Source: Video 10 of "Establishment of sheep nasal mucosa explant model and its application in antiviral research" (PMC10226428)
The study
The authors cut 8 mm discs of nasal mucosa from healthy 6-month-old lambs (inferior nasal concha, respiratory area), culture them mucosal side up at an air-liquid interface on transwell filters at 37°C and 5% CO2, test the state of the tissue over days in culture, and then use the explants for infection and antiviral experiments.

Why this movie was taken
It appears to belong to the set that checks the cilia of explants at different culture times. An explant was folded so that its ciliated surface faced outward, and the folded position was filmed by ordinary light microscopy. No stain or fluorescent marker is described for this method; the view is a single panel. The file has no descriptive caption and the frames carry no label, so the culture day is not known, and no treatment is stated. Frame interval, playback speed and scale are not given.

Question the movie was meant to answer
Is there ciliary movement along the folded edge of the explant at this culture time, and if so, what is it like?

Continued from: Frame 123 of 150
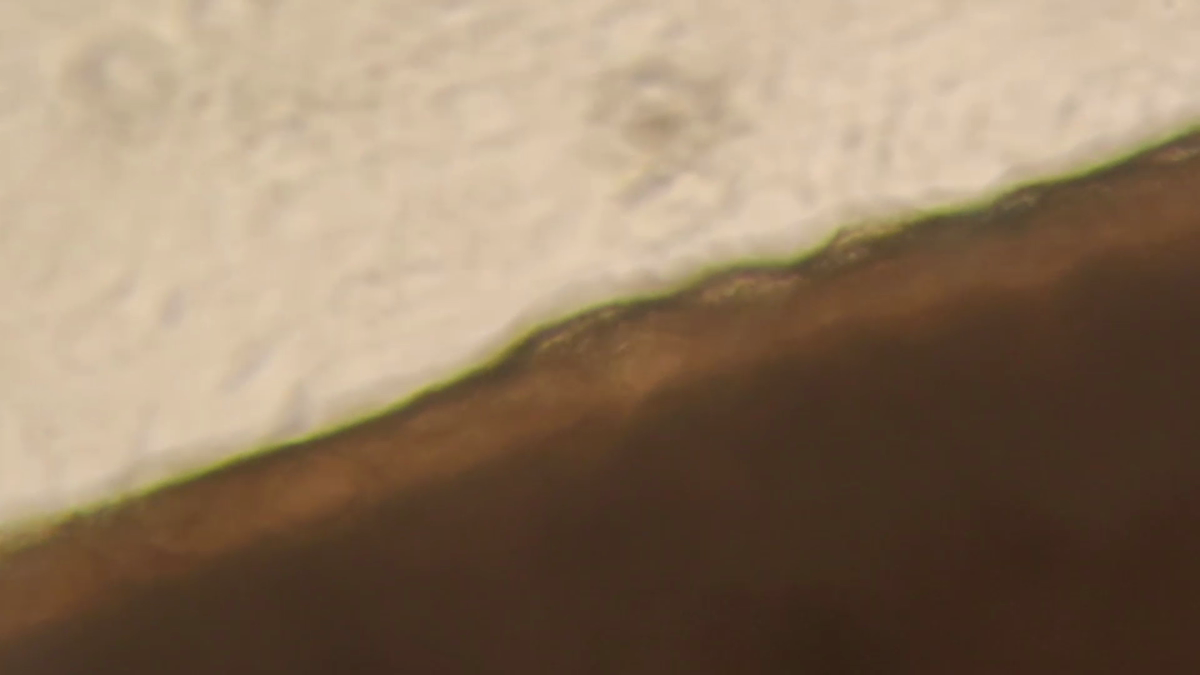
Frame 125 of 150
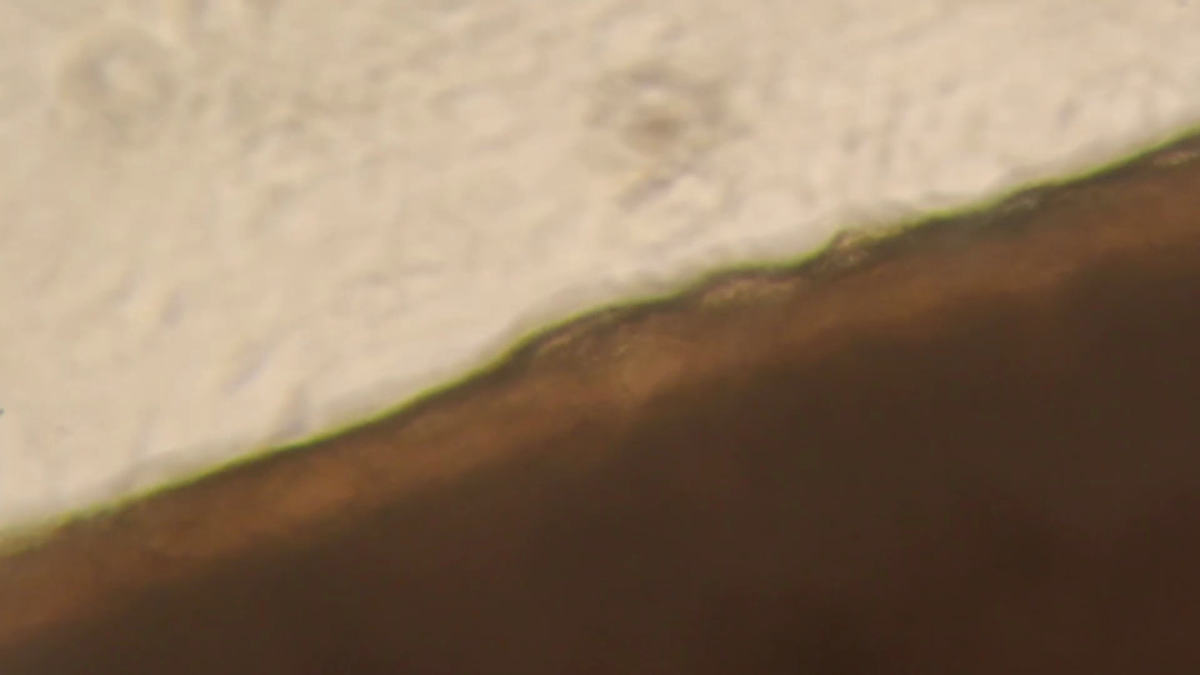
Flow along the epithelium continues over these two steps. The small dot in the fluid, recently a faint ring, moves on along the mucosa, and the fainter particle beside the border advances in the same direction. The tissue shows no new activity of its own, and no ciliary stroke is resolved. The whole fold moves very slightly further toward its deep side, much less than in the previous interval, while its bulges keep their shape, so this is refocusing or movement of the view rather than a response of the mucosa.

The translucent band persists outside the border and still follows the bulges, without a travelling wave or localised flicker. It fits a defocused part of the fold, though a layer of cilia and mucus could lie within it.

A tiny dark speck appears in the fluid at the edge of view in the last frame, some distance off the epithelium. It may be another particle drifting in, but one appearance gives neither direction nor speed. If it travels along the mucosa, it could provide another test of the current.

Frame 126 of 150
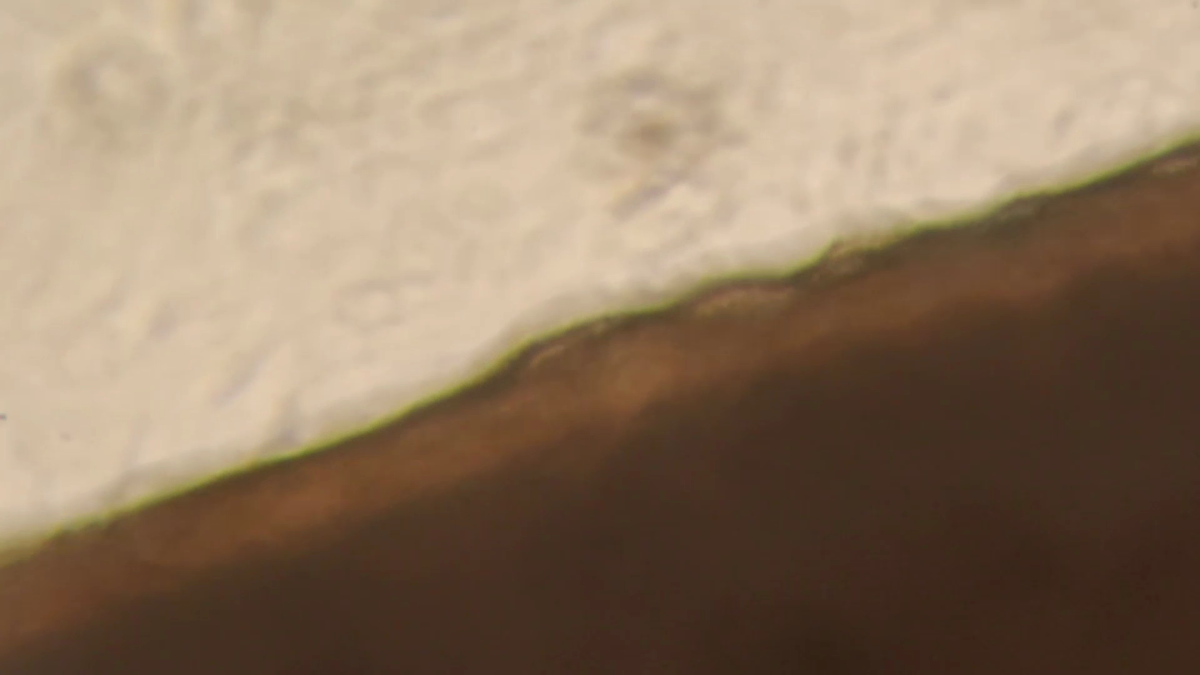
The mucosa is being carried along passively, and its ciliated cells show no new activity. The whole fold shifts again toward its deep side, and the background shadows shift by a similar amount in much the same direction. The view as a whole is probably moving, which tissue contraction could not cause.

The granular patches blur further while the translucent band becomes slightly stronger along much of the border. The band moves with the fold and follows its bulges, as cilia under mucus would, but its strengthening as focus is lost favours a defocused edge. It shows no wave or local flicker.

Measured against the tissue, the dot in the fluid and the particle beside the border both step forward along the mucosa. The new dark speck is still there and moves less than the shadows, so relative to them it may have edged the same way. One step at the limit of view cannot establish its path, and beating remains unproven.

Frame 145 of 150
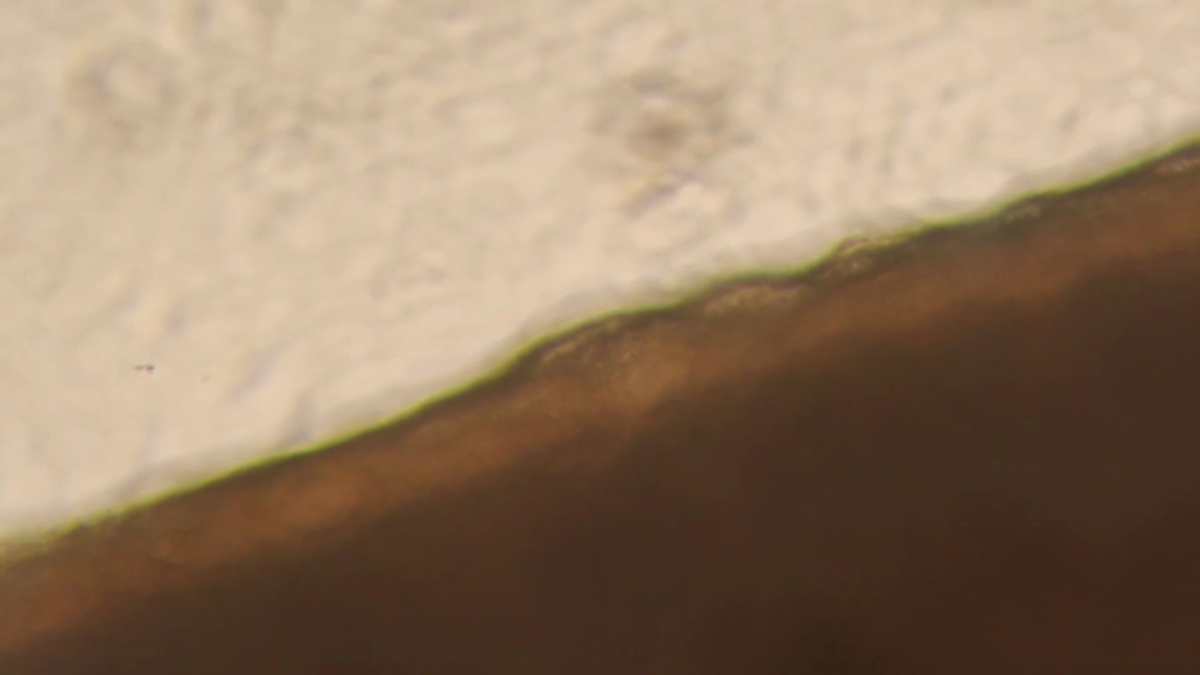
The fluid flows along the epithelium as fast beside the cells as it does farther out, so the surface itself is very probably pushing it. Three particles can now be compared: the dark speck, perhaps a cell fragment or mucus clump; the fainter dot somewhat nearer the epithelium; and a small particle almost touching the border. Relative to the tissue, all three travel the same way without clear reversal, at nearly the same average pace, and the one at the border is no slower than the others. Medium drifting past a passive, stationary wall would be held back there. Beating cilia are the most likely motor, although a particle lying in front of or behind the edge could appear closer to it than it is.

The granular patches regain only a little detail, and their earlier blur came with refocusing rather than damage. The translucent band eases slightly as they sharpen, having strengthened as they blurred, so a defocused edge remains its better explanation. A layer of cilia and mucus could still be hidden there. No strokes or travelling wave are resolved, so beating is inferred from transport.

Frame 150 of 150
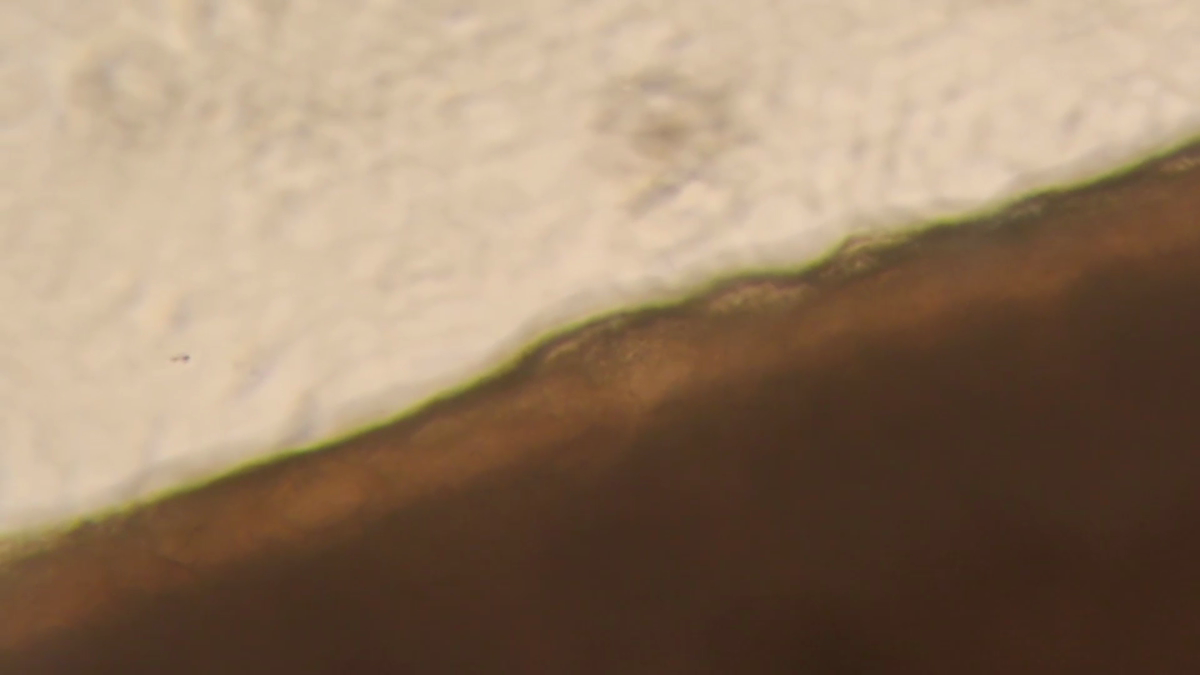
The fluid keeps flowing along the epithelium while the explant and background shadows stay almost still. The dark speck advances nearly parallel to the mucosa, with slow and fast steps but no reversal, and the fainter dot ahead of it moves the same way at a similar pace until it fades at the very end. The particle beside the border is lost after about two more frames, still heading in that direction. Motion shared by particles at different distances is a current, not the chance wandering of one object.

The epithelium keeps its outline and bulges, and the granular patches stay softer than they were early in the movie. The translucent band persists without a travelling wave or local flicker; it most likely reflects focus, and a layer of cilia and mucus within it cannot be excluded.

The movie therefore ends with an intact-looking surface and a sustained current that cilia probably drive. Individual ciliary strokes are still not resolved, and beat frequency and coordination cannot be judged from this view.

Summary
In nasal respiratory epithelium, goblet cells supply mucus, and ciliated cells use ATP-driven dynein to beat in coordinated waves that carry it along. In this folded lamb explant, the epithelium stayed continuous from frame 1 to frame 150, with its bulges in place and no visible shedding. No individual cilium, stroke or metachronal wave was resolved.

The fluid beside it flowed in one direction along the mucosa throughout. A speck crossed most of the field between frames 1 and about 115, and other particles went the same way at different distances and depths. Until about frame 45, particles far apart also jerked back and forth in step, so the whole fluid was probably rocking on top of the steady current. A particle close to the border went about one and a half times as fast as the speck (frames 21–49), and a later one kept pace with particles farther out (frames 126–145). Granular patches on two bulges changed texture quickly until focus shifted. Shifts of the whole fold between about frames 112 and 145 came with refocusing and movement of the view, not contraction.

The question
Ciliary movement is probably present, but the evidence is indirect. The strongest support is flow that is at least as fast beside the stationary tissue as farther away. Drift of the medium past a passive wall should be slowest there, whereas beads nearest beating human nasal cilia moved fastest [PMC5510807]. Only two near-surface particles were followed well, and each could lie at another depth. The second support is rapid texture change in two bulges, more than movement or focus explains and greater than in plain border; cilia seen face-on could cause it, and so, less likely, could video compression. Four other videos from the same study (7, 8, 9 and 11) show about two to three times stronger surface flicker for their contrast. Cilia here may be fewer, weaker or simply less well in focus. Beat frequency in real time, stroke form and coordination cannot be judged, and without culture days no change with culture time can be inferred.

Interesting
1. The fluid beside the cells outpaces or matches fluid farther out, and does not share the clear rocking reversal (frames 26–45, 126–145). This suggests a motor at the surface, with bulk rocking damped next to the tissue. I am fairly confident of the current and moderately confident of its ciliary cause. Beads tracked at known depths, with reversible dynein inhibition and a tissue-free control, would test it.

2. Fast flicker is concentrated in granular patches on two bulges, repeating roughly every two and a half to three frames (frames 12–110). If the frame rate were ordinary video, that would fall near normal ciliary beat rates, but the rate is not given and faster beats could alias. Confidence is low to moderate. High-speed imaging of these bulges, then acetylated tubulin staining, would show whether ciliated cells cluster there.

3. The translucent band outside the border strengthens as granular detail is lost and eases slightly as a little returns (frames 108–150). That pattern points to a defocused edge more than a ciliary layer; confidence is moderate. A focus series, followed by mucin and tubulin staining of the same edge, could settle it.

